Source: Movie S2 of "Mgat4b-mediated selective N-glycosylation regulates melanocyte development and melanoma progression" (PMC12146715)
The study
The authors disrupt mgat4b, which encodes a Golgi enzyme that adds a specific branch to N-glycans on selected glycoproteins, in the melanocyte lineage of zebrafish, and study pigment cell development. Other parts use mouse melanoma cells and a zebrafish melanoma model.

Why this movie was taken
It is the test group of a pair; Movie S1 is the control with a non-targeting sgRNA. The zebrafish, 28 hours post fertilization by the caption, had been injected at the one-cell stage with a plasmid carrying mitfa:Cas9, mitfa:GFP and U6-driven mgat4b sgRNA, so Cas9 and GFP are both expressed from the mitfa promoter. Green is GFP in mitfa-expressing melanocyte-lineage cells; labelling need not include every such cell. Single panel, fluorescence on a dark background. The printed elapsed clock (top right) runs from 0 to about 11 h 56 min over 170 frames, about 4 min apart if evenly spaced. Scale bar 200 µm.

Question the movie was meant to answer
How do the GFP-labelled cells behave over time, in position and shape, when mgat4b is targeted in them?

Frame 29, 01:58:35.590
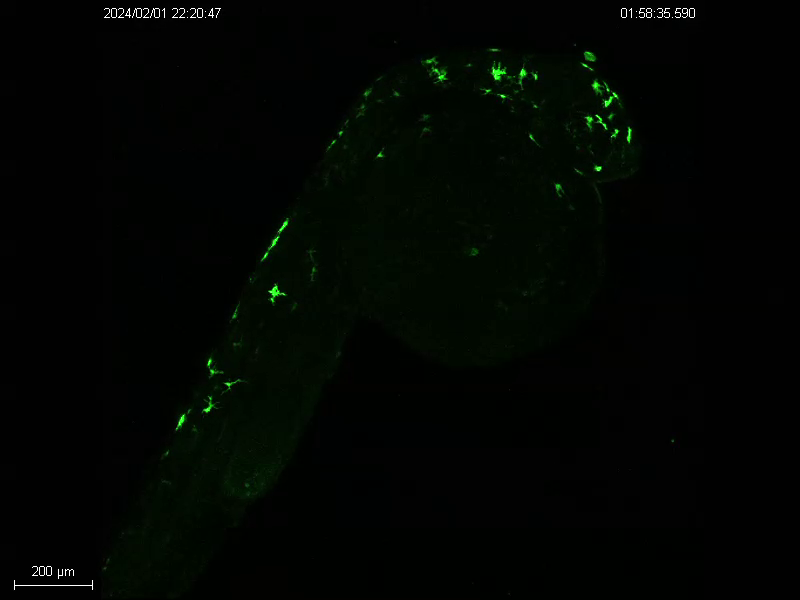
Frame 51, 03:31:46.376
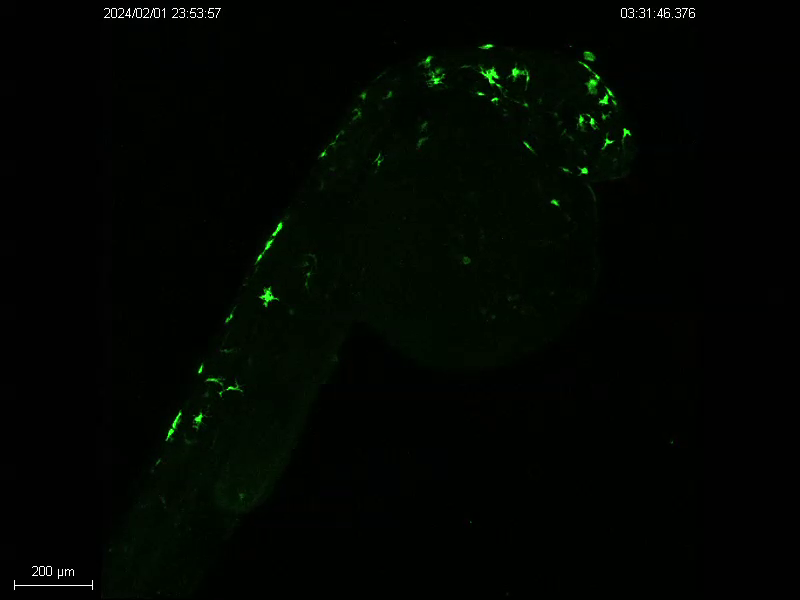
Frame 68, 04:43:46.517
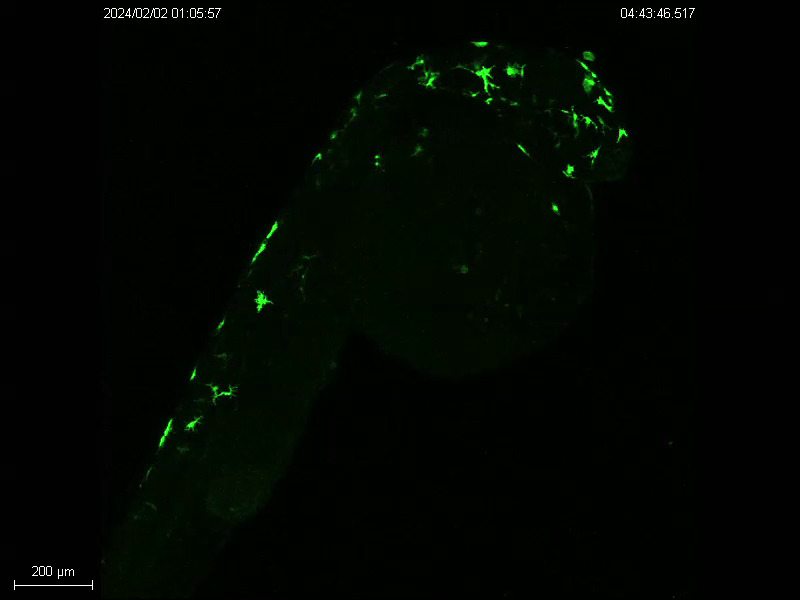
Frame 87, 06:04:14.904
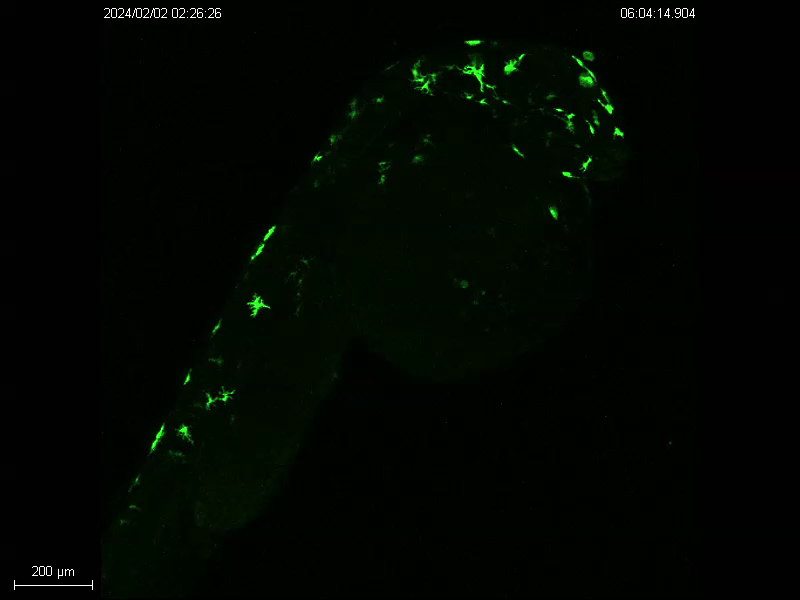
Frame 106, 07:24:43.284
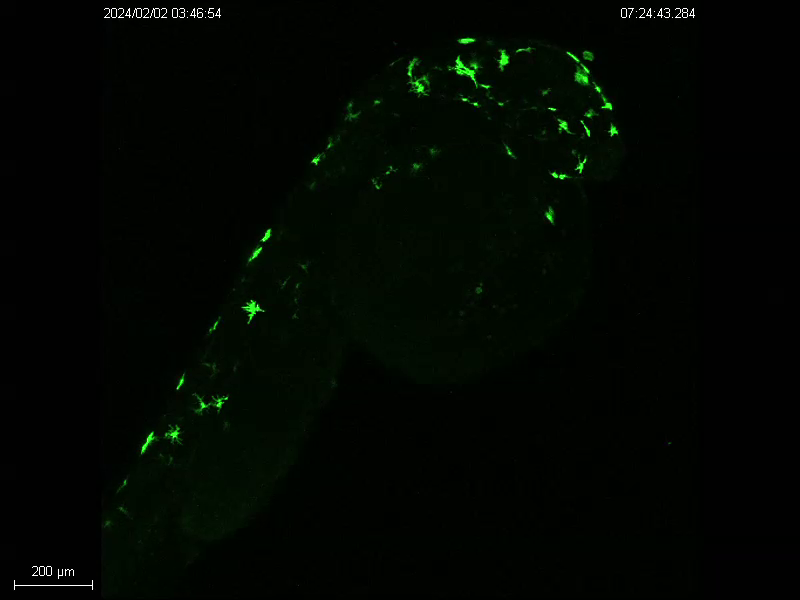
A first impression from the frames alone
Two targeted cells converge steadily from opposite sides, one tailward and one headward against the drift. Seen: the spindle moves tailward and ventrally through nearly the whole movie, while the faint cell nearer the trunk moves headward and ventrally from about frame 78 on. Their separation falls from roughly 270 µm to roughly 95 µm in about 10 h (my estimate from the contact sheets and scale bar). Rigid embryo drift cannot change a separation. This relative displacement exceeds that of the two rear-trunk cells, and the notes treat neither cell as a traveller. By the end, both lie with the presumed daughters in one oblique line along the head-yolk border. Inference: either slow directed migration toward a shared route, or compression of the tissue between head and yolk as the head straightens. The smooth, nearly constant motion favours tissue flow. If it is flow, cell tracks in this region need correction with a local deformation field, not one drift vector.

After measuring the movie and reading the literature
Two pigment cells approach; only one outruns its neighbours
Two glowing pigment-lineage cells near a fish embryo's head come much closer together overnight: one moves with the labelled head cells around it, while the other, newly born from what looks like a division, moves forward more than anything measured near it.

The first reader saw two GFP-labelled cells behind the eye draw together and offered directed migration or tissue compression, preferring compression. The approach is real: one pair goes from 273 µm apart at frame 29 to 95 µm at frame 170, close to the eye estimate. It quickens from 9 to 21-23 µm/h, so it is not constant.

Three tests that a cause would need cannot be run: depth, a marker of unlabelled tissue, and other embryos. A substitute, following faint background with labelled cells masked, came out partly against a one-cell explanation. Background by the spindle shifts 43-46 px tailward and background by the faint cell not at all, which could supply about 110 µm of the approach. The test is weak, since it under-reads trunk motion and can stick at zero. The reader's compression idea therefore survives in part.

What is seen is that the two cells differ. The spindle moves as its four nearest tracked cells do, within 17 µm, and with the head cohort. The faint cell is the only 1 of 29 fully tracked cells with net headward motion, and its 161 µm departure from its neighbours is the largest. A shorter track, 79, also goes headward. In the laboratory frame each cell supplies about half of the approach; other frames credit the faint cell with more.

The faint cell has a history the reader missed. One body resolves into two at frames 12-14, as in a division. The sister goes ventrally; the faint cell goes ventrally and headward, ending 118 µm away. After frame 120 it is elongated along its path, though earlier it is not. This favours migration on top of shared ventral movement, but does not prove it. A known ventral-rostral tissue stream in this region and a second sister pair separating along a similar axis keep pure tissue flow possible, about one in four.

The control has no comparable pair (37 tested) but hardly any cells there, so nothing can be attributed to mgat4b.

The paper does not mention the pair. It describes targeted cells as arrested, marks trunk cells only, and plots mutant tracks running left and down, the direction in which the whole trunk shifts here. I found no mention of drift correction. The reader's advice holds: tracks here need local correction. One embryo, one cell, cause untested: modest interest.

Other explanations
1. Tissue movement alone at the head-trunk junction, about 27%. FOR: masked background may converge by about 110 µm; less strictly masked background beside the faint cell moved (+3,+63), ventral like the cell, though possibly contaminated by cell halo; all four cells of the group (28, 56, 22, 79) move headward and ventrally relative to the head cohort; both sister pairs separate along a similar axis, (+39,-26) and (+22,-12) px; a ventral-rostral tissue stream is known (PMC4010675). AGAINST: no background patch moves headward; a loose affine fit to 17 labelled cells (64 µm rms) predicts 254 µm final separation, not 95.
2. Rigid drift alone, under 3%: cannot change a separation.
3. Projection over the curved yolk as sole cause, about 5%. FOR: single-plane display of an xyzt stack, cell blurs late. AGAINST: size of the approach, with reshaping. It can bias all numbers.
4. Two-sided directed migration to a shared route, about 5%. AGAINST: spindle's residual along the joining line is -11 to +42 µm by reference, 17 µm in all against nearest tracks.
5. Track swap: not seen in close-ups over f14-169.

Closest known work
Nearest: PMC4010675 (opened): occipital tissues, neural crest included, move in a ventral-rostral stream along the pharynx. Same: region and direction. Differs: no mitfa cells, mgat4b or sister comparison in passages read. Left as new: one labelled pigment-lineage cell in one embryo going headward beyond its sister and neighbours.
PMC9214262 (opened): trunk crest leaders divide and daughters differ in speed and directionality. Differs: ganglion lineage in trunk.
PMC2940735 (opened): melanophores on lateral trunk and yolk sac nearly lost in tfap2a/e-deficient embryos; kita mutants migrate less. Same: pigment cells reach the yolk. Differs: no tracks of this route in passages read.
PMC3729970 (opened): optical flow plus affine fit for cranial crest. Same: method idea.
PMC2483736 (opened): nothing on this route in passages read.
Other hits seen only as titles and openings.

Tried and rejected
My first version credited the faint cell with 78-106% of the approach by using head or trunk cells as its reference. The background test makes that too strong, because the tissue beside the faint cell may not move with the head; the range over five frames is 54-106% and I now say about half. Fixed-threshold silhouettes failed; redone with relative thresholds, using only the higher-threshold head and yolk fronts. First background flow with light masking could be contaminated by cell halo, so repeated with all tracked cells masked at two radii; trunk checks show it is biased and noisy. Track 30 set aside. The affine fit is too loose to exclude local flow.

